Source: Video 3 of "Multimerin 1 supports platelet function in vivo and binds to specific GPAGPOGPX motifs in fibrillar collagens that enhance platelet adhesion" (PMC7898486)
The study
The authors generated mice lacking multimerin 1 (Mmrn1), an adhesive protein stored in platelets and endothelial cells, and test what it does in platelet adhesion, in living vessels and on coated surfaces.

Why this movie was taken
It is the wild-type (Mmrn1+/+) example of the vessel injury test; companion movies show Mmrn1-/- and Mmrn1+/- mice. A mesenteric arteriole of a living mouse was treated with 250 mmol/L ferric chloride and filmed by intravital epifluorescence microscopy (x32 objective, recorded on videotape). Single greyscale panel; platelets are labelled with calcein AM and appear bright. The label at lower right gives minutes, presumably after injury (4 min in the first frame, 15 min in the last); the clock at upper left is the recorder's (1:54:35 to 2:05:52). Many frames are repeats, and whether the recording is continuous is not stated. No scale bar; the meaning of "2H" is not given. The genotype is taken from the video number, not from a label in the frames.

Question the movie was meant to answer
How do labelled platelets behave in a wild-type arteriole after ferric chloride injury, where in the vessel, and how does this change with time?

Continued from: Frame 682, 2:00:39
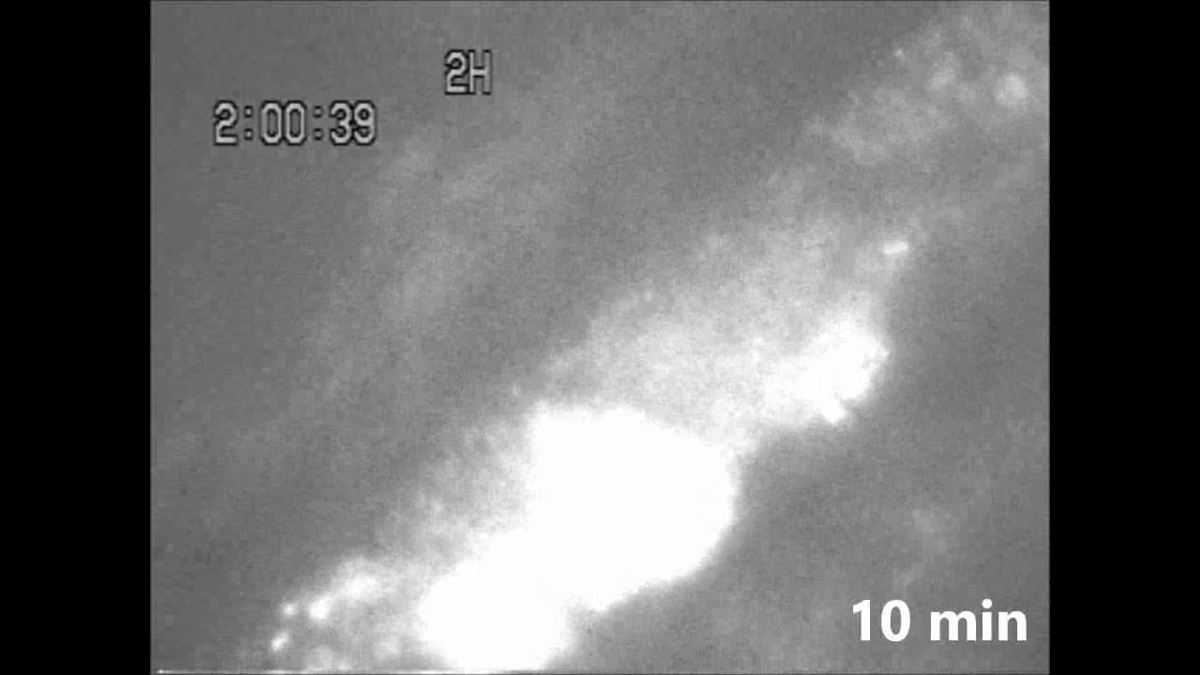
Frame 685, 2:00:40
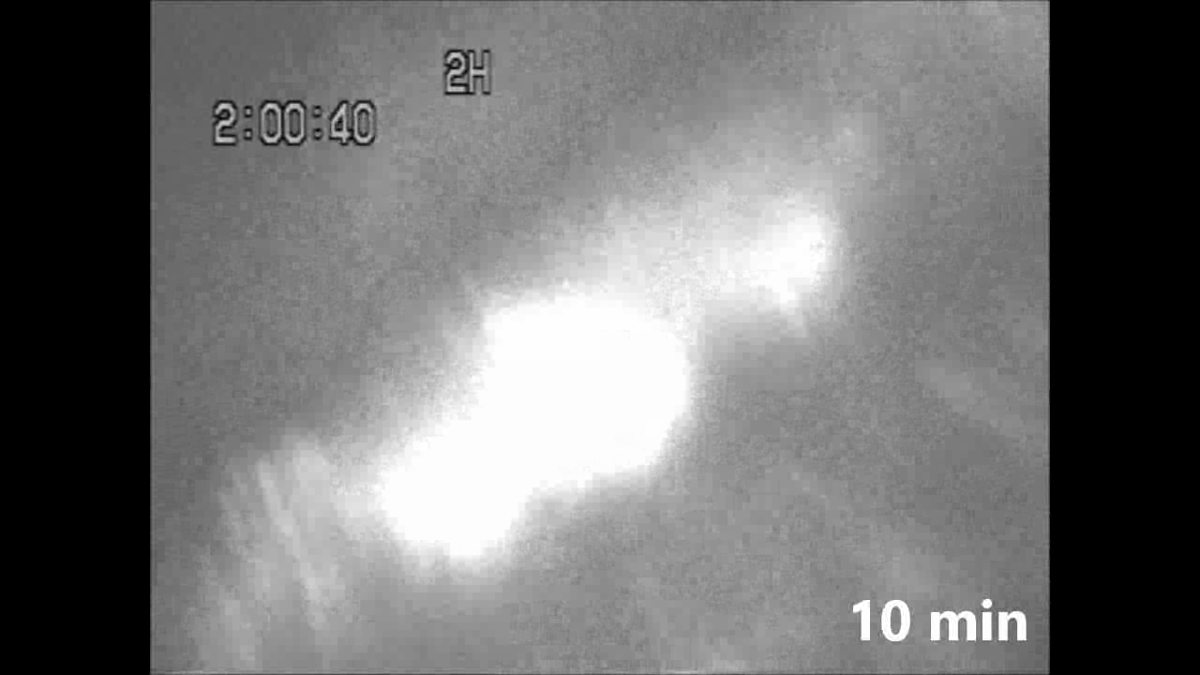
The thrombus shows no real growth or loss here: it stays attached as one unit while the tissue or stage moves. The lobed mass, the largest mass, its second rounded part and the small point near the lobed tip all shift by the same amount, which supports that point being adherent.

Because the field moved, the far end of the second rounded part is now in view. The largest calcein-labelled accumulation is therefore two broad lobes joined at a waist, and it ends along the vessel instead of continuing as a plug. It probably formed as neighbouring aggregates grew until their platelets bridged, though saturation could hide a gap between them.

The clusters near the opposite margin become parallel streaks lying roughly along the direction of the shift, so this is motion smear, not platelets streaming. The blurred grainy deposit has likewise not detached. Fainter streaks outside the thrombus could be smeared tissue or a neighbouring vessel, so this interval adds no evidence about flow.

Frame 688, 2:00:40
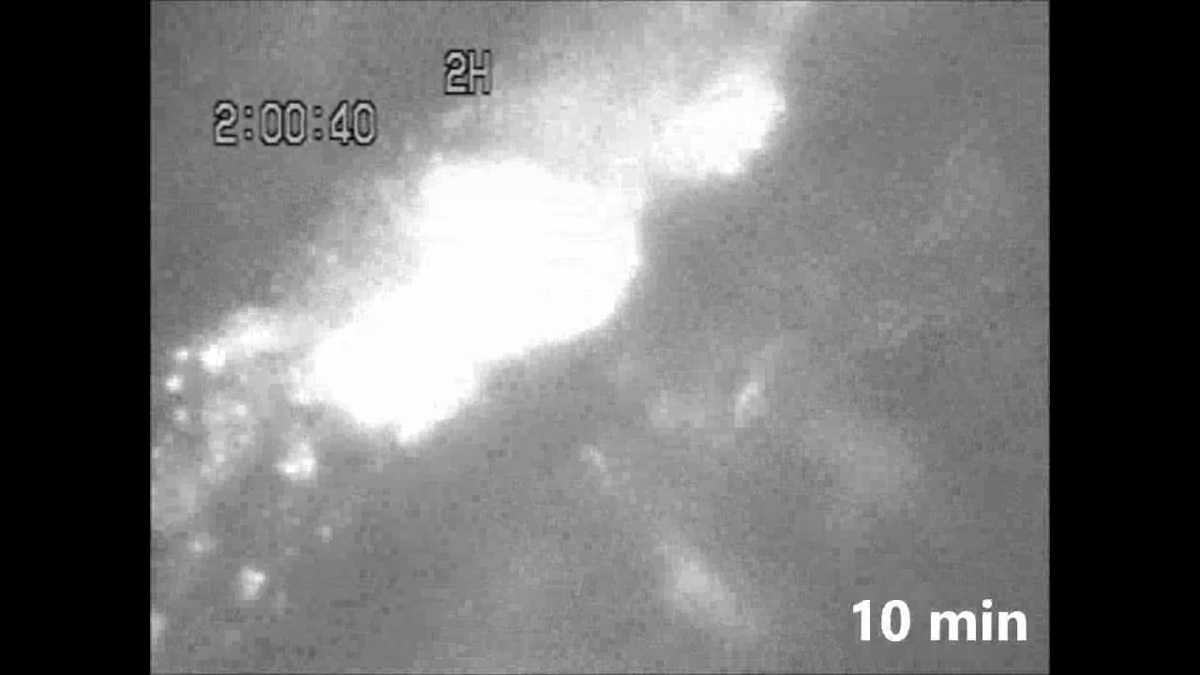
The thrombus still holds as one attached structure, with no clear growth or loss in this fraction of a second. The two-lobed mass and the separate rounded clump beyond it shift together by the same amount, so the tissue or stage moved, not the platelets.

As the motion slows, the parallel streaks beyond the smaller lobe resolve into separate calcein-labelled points and small clusters. Single platelets or small aggregates therefore lie beside the tightly packed thrombus, but so short an interval cannot show whether they are fixed to the wall or rolling along it. The pointed tip on the smaller lobe is most likely revealed by sharper focus.

Across the dim region beside the thrombus, an elongated body and a small spot keep pace with the mass, so they are probably fixed in or near the wall or tissue. Another small body there appears only at the end, while a fainter patch disappears; passing cells are possible, but focus could explain both, and flow stays unproven.

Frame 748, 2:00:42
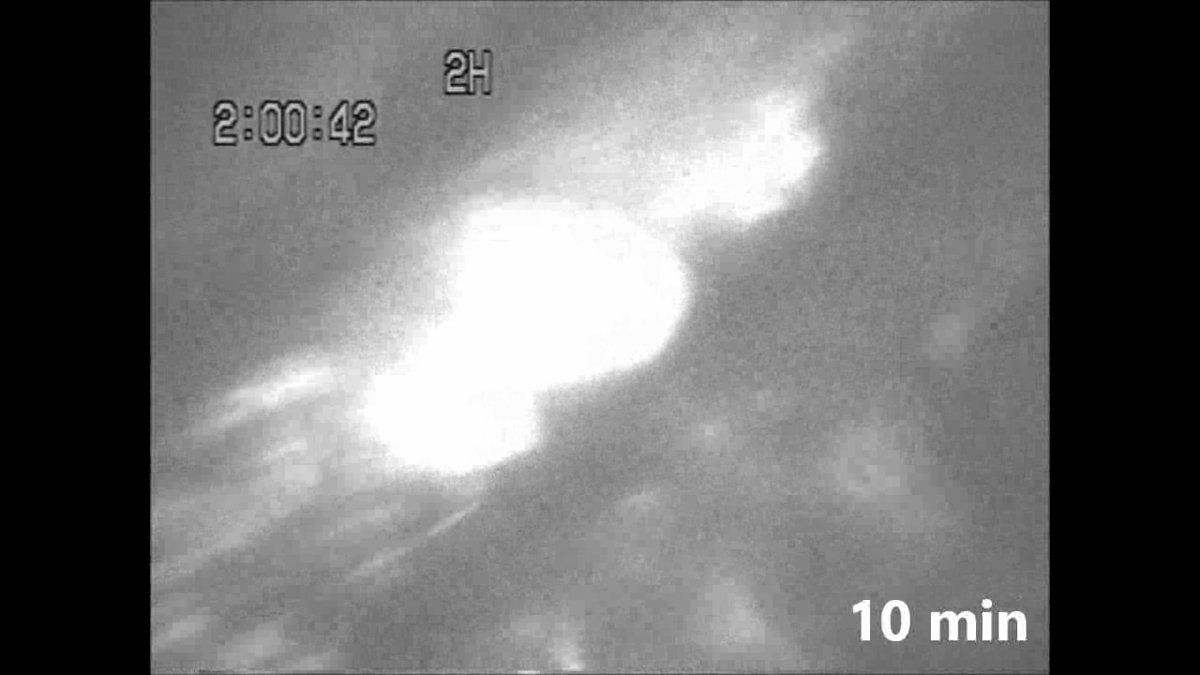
The thrombus stays anchored while small aggregates roll toward it along the vessel. The two lobes and the separate clump keep their outlines and spacing, so there is no real growth or loss of the main body.

Beside the smaller lobe, two behaviours separate once tissue motion is allowed for. Calcein-labelled points near one vessel margin keep their positions, as expected of integrin-locked platelets. Nearer the lumen, point after point glides the same way, into or past the smaller lobe, at roughly half a vessel width per second. Free-flowing blood would cross the field in a frame or two, so these are probably platelets and small aggregates translocating on the injured wall on reversible bonds, or carried in blood slowed by the obstruction. Their common direction makes the smaller lobe the upstream end of the thrombus and shows that blood still moves.

At 2:00:42 nearly everything beside the lobe smears parallel to the thrombus's shift, so that burst of streaks is mostly movement. Across the dim region one hazy patch persists, while smaller bodies come and go, perhaps in a neighbouring vessel.

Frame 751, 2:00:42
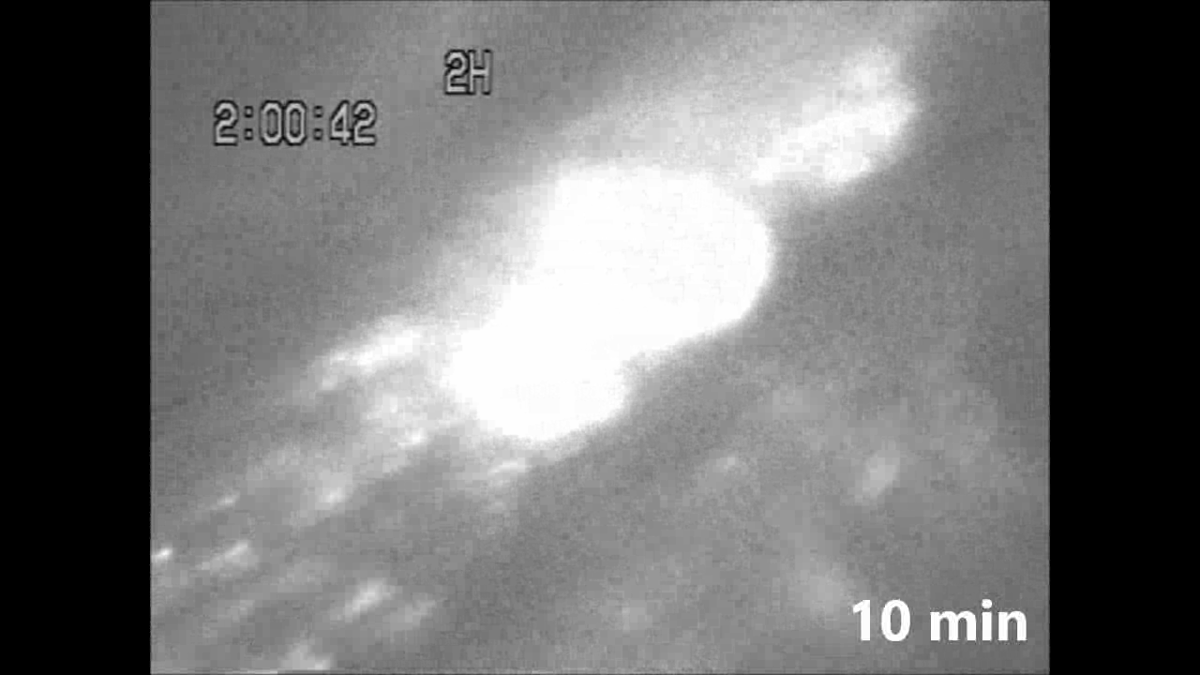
The thrombus stays attached and shows no clear growth or loss in this fraction of a second. The two-lobed mass, the separate clump and the elongated deposit beside the smaller lobe all shift together along the vessel, so the tissue or stage moved again.

The separate clump now shows bright strands and grains within a fainter body, so its calcein-labelled platelets probably sit as several small aggregates, packed less densely than those in the saturated main mass. A focus change explains this loss of uniform brightness better than shedding, since the clump keeps its outline.

Beside the smaller lobe, the streaks shorten into separate bodies, as expected of adherent platelets once smearing eases. The thin streak near that lobe has no clear counterpart, so a passing cell remains possible there. Across the dim region, several hazy patches keep pace with the thrombus, so more of them are probably fixed in wall or tissue than the last note implied. One brighter body among them is new, but focus could account for it.

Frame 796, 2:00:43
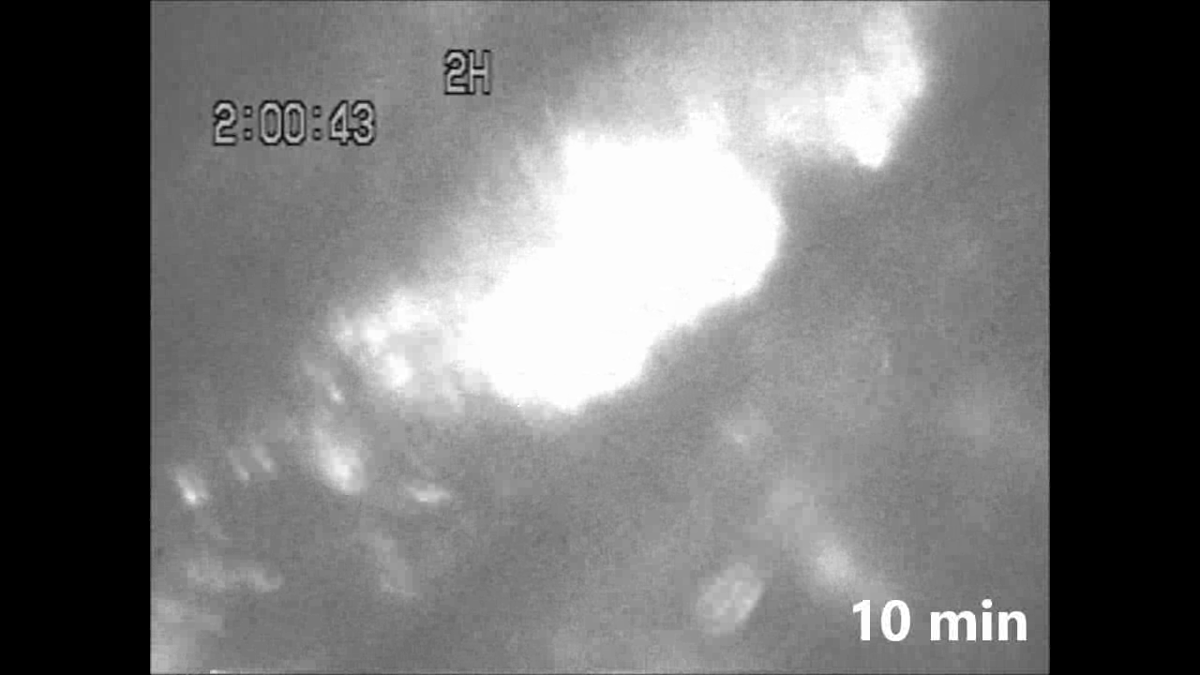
Small aggregates keep feeding toward the upstream end of the thrombus, while the packed mass itself stays put. Near the vessel margin, calcein-labelled points hold their arrangement, as firmly adherent platelets would. On the lumen side, clusters glide together toward the smaller lobe at a few tenths of a vessel width per second or faster; a dense group passes in the first second and fewer follow. They are probably rolling or sliding on reversible bonds, and those that reach the lobe either join it or slip past its flank, since saturation hides which.

One encounter can be followed. At 2:00:43 a bright body arrives at the lobe's edge, a short protrusion stands there for a fraction of a second with a bright point beside it, then both are gone. An aggregate was probably caught only briefly and pulled off again by flow.

Across the dim region, one elongated patch persists, but the brighter body noted last time vanishes and grainy or ring-like bodies appear for moments. These are more likely passing cells, possibly leukocytes in a neighbouring vessel.

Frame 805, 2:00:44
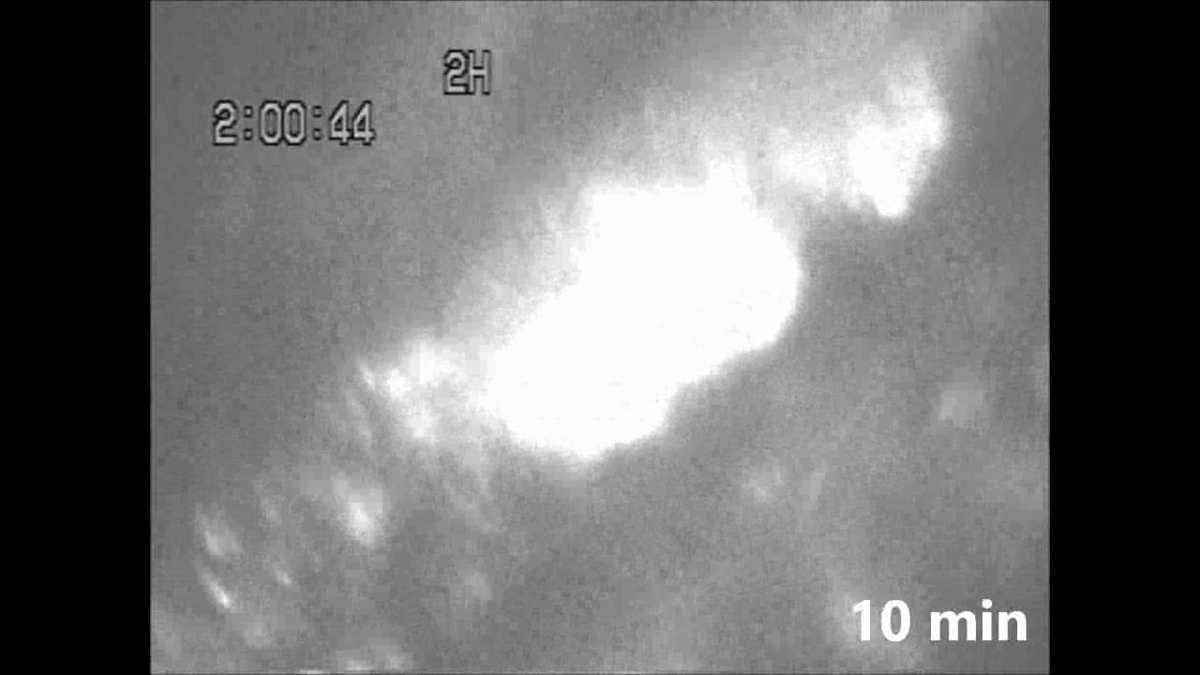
The thrombus stays anchored, with no clear growth or loss, while labelled aggregates still glide toward it. The two-lobed mass and separate clump keep their spacing as the field shifts, slowly at first and faster at the end. The smaller lobe's outline changes slightly and reverses; focus or slight flexing of its edge explains this better than growth.

When movement pauses, a row of calcein-labelled points along the vessel margin and a larger cluster beside it hold their arrangement, as firmly adherent platelets would. On the lumen side, a fresh group of points enters from upstream and moves along the vessel toward the smaller lobe, so flow continues there and attachment is at best reversible. The final streaks are movement smear.

A round body at the far tip of the separate clump stays with it, perhaps a small aggregate or captured leukocyte. Across the dim region the grainy oval disappears, then a similar, ring-like one shifts slightly independently of the thrombus before fading: probably a slow leukocyte, perhaps in a neighbouring vessel.

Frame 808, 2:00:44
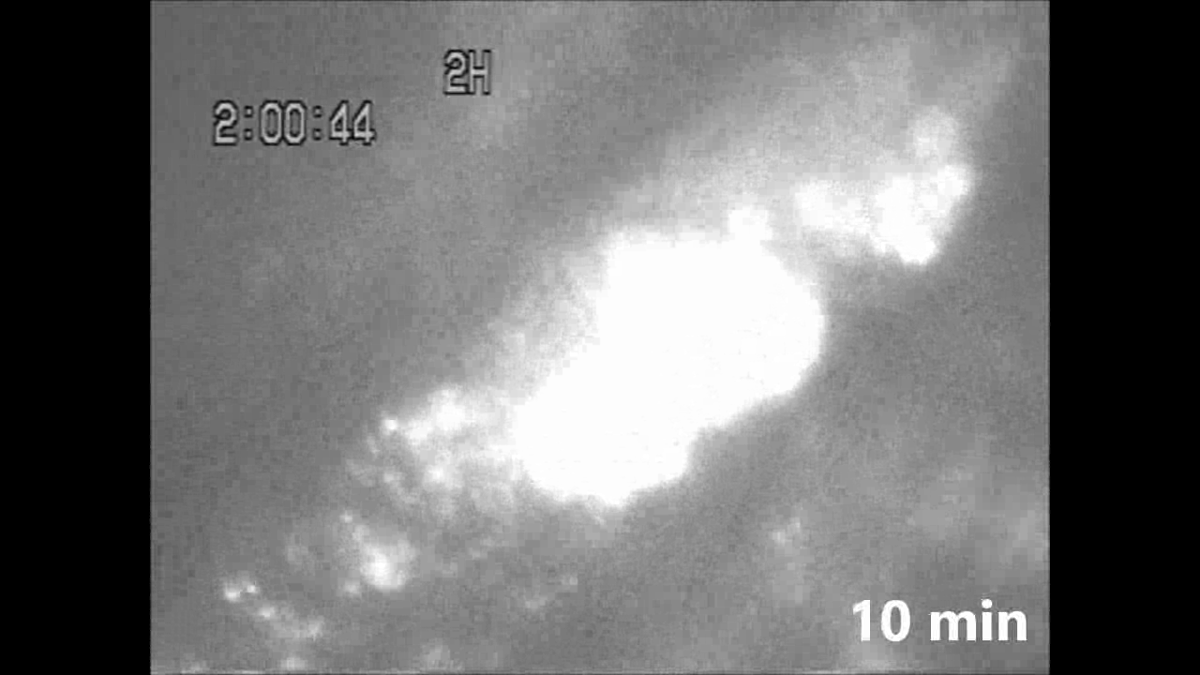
The thrombus shows no clear growth or loss and stays attached: the two-lobed mass, the separate clump and the patch of deposits beside the smaller lobe shift together, so the tissue or stage is still moving. As the smear eases, calcein-labelled platelets in the separate clump resolve into several small rounded aggregates, including the one at its far tip, which stays with it. A knob on the larger lobe also becomes distinct. Both fit a thrombus assembled from aggregates bridged by αIIbβ3, but the new detail comes from reduced blur and perhaps better focus.

Farthest from the smaller lobe, a larger cluster keeps its place while several fine points regroup into a different row, more than the shared shift explains. Weakly held platelets there are probably being moved by residual flow.

Across the dim region, one faint patch keeps pace with the thrombus and is probably fixed. A ring-like body moves farther than the thrombus does and is then lost from view, again fitting a mobile leukocyte, though its vessel is uncertain.

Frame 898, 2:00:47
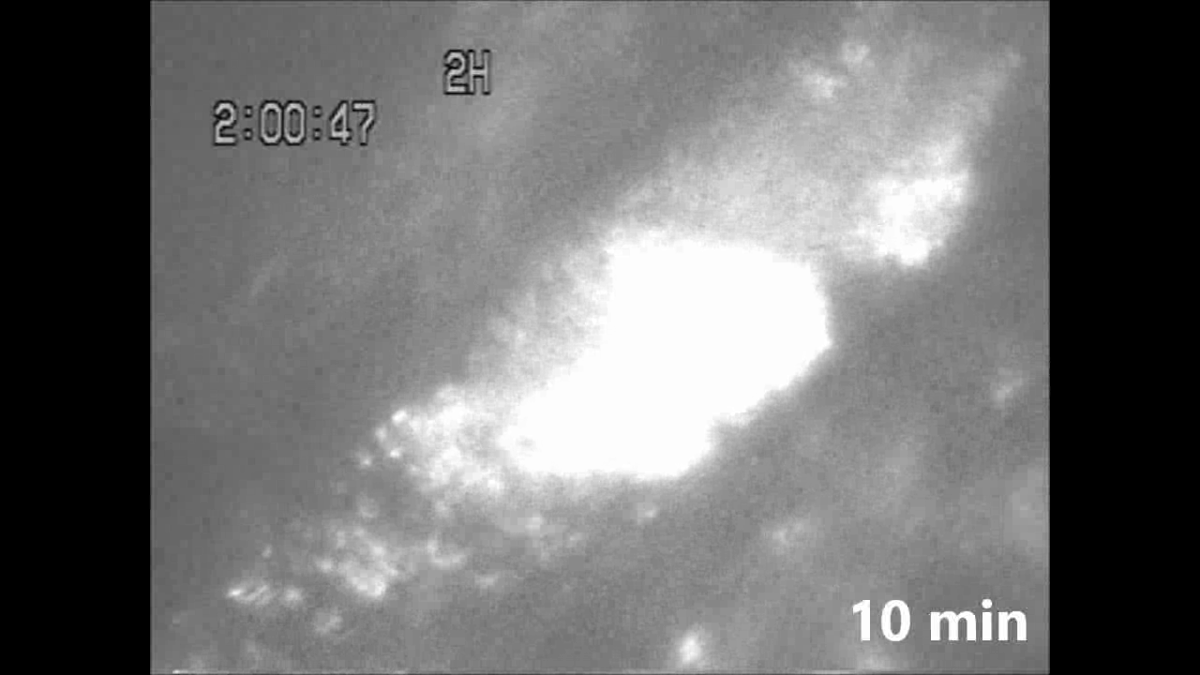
The thrombus core stays anchored while small aggregates stream to its upstream end and its downstream side probably loses some. With the field nearly still, tissue movement cannot explain either change. Beyond the smaller lobe, calcein-labelled bodies travel one after another along the vessel toward it, the clearest at about half a vessel width per second, and vanish into or past its edge. Only points near the margin and one larger cluster keep their places, so most contacts there are rolling or sliding on reversible bonds, and blood still moves. The lobe's pointed lumen-side edge lies along their path and flattens over two seconds, probably worn away or deformed by that flow.

On the downstream side, the knob on the larger lobe and the nearest part of the separate clump disappear within about half a second at 2:00:44-2:00:45 and do not return. Small aggregates probably broke away, although no fragment is seen leaving and a local focus change remains possible. The rest of the clump stays.

Near the opposite margin, two small bodies appear and linger, perhaps newly tethered. The main mass gains nothing visible, though saturation hides its thickness.

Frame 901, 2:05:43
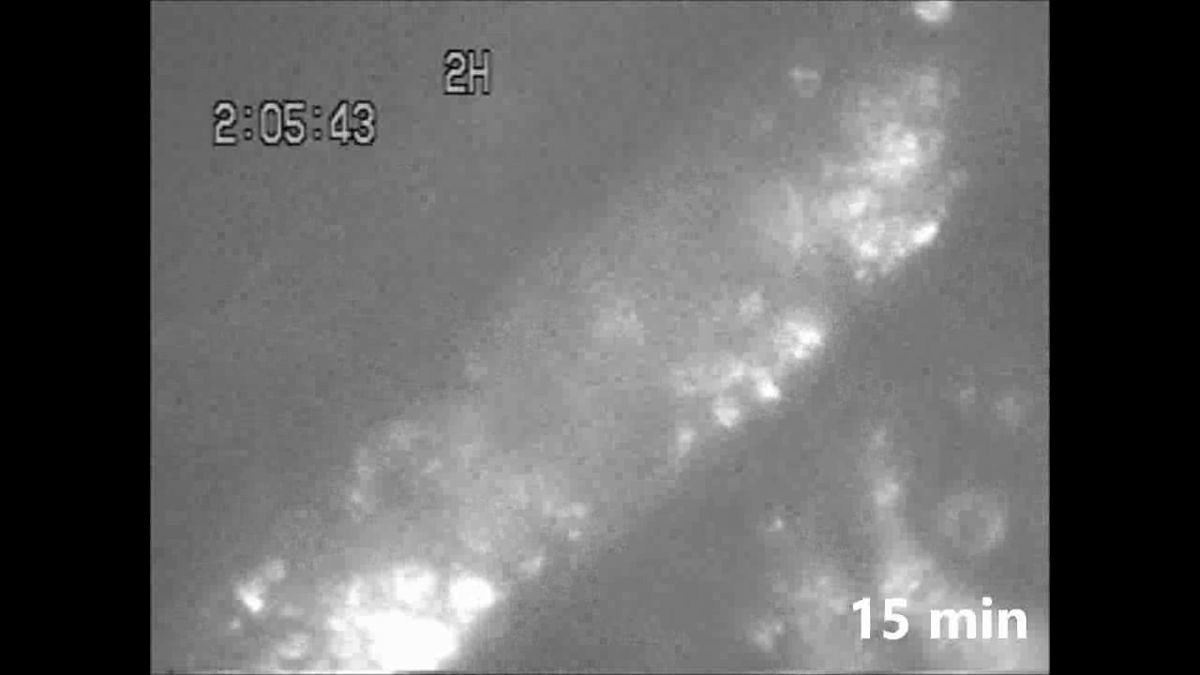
The injured arteriole still carries platelet aggregates at 15 min, but this segment now looks only partly lined, with no mass across its middle. The recording skips almost five minutes, so how this came about is unseen. Calcein-labelled platelets form a row of small clumps along one sharp margin, a lumpy cluster at one end and a dense, bright mass at the other. The vessel outline and end cluster resemble the 10 min view, so the huge two-lobed thrombus may have embolized or slid along the vessel, leaving its better-anchored base. But the operator may equally have moved the field, so its loss is not proven.

The hazy central region probably includes open lumen, although one frame cannot show flow or how firmly the clumps hold. Outside this margin, labelled cells line a branching, narrow path that is probably a neighbouring vessel. The ring beside it could be a leukocyte, but defocus also turns bright cells into rings.

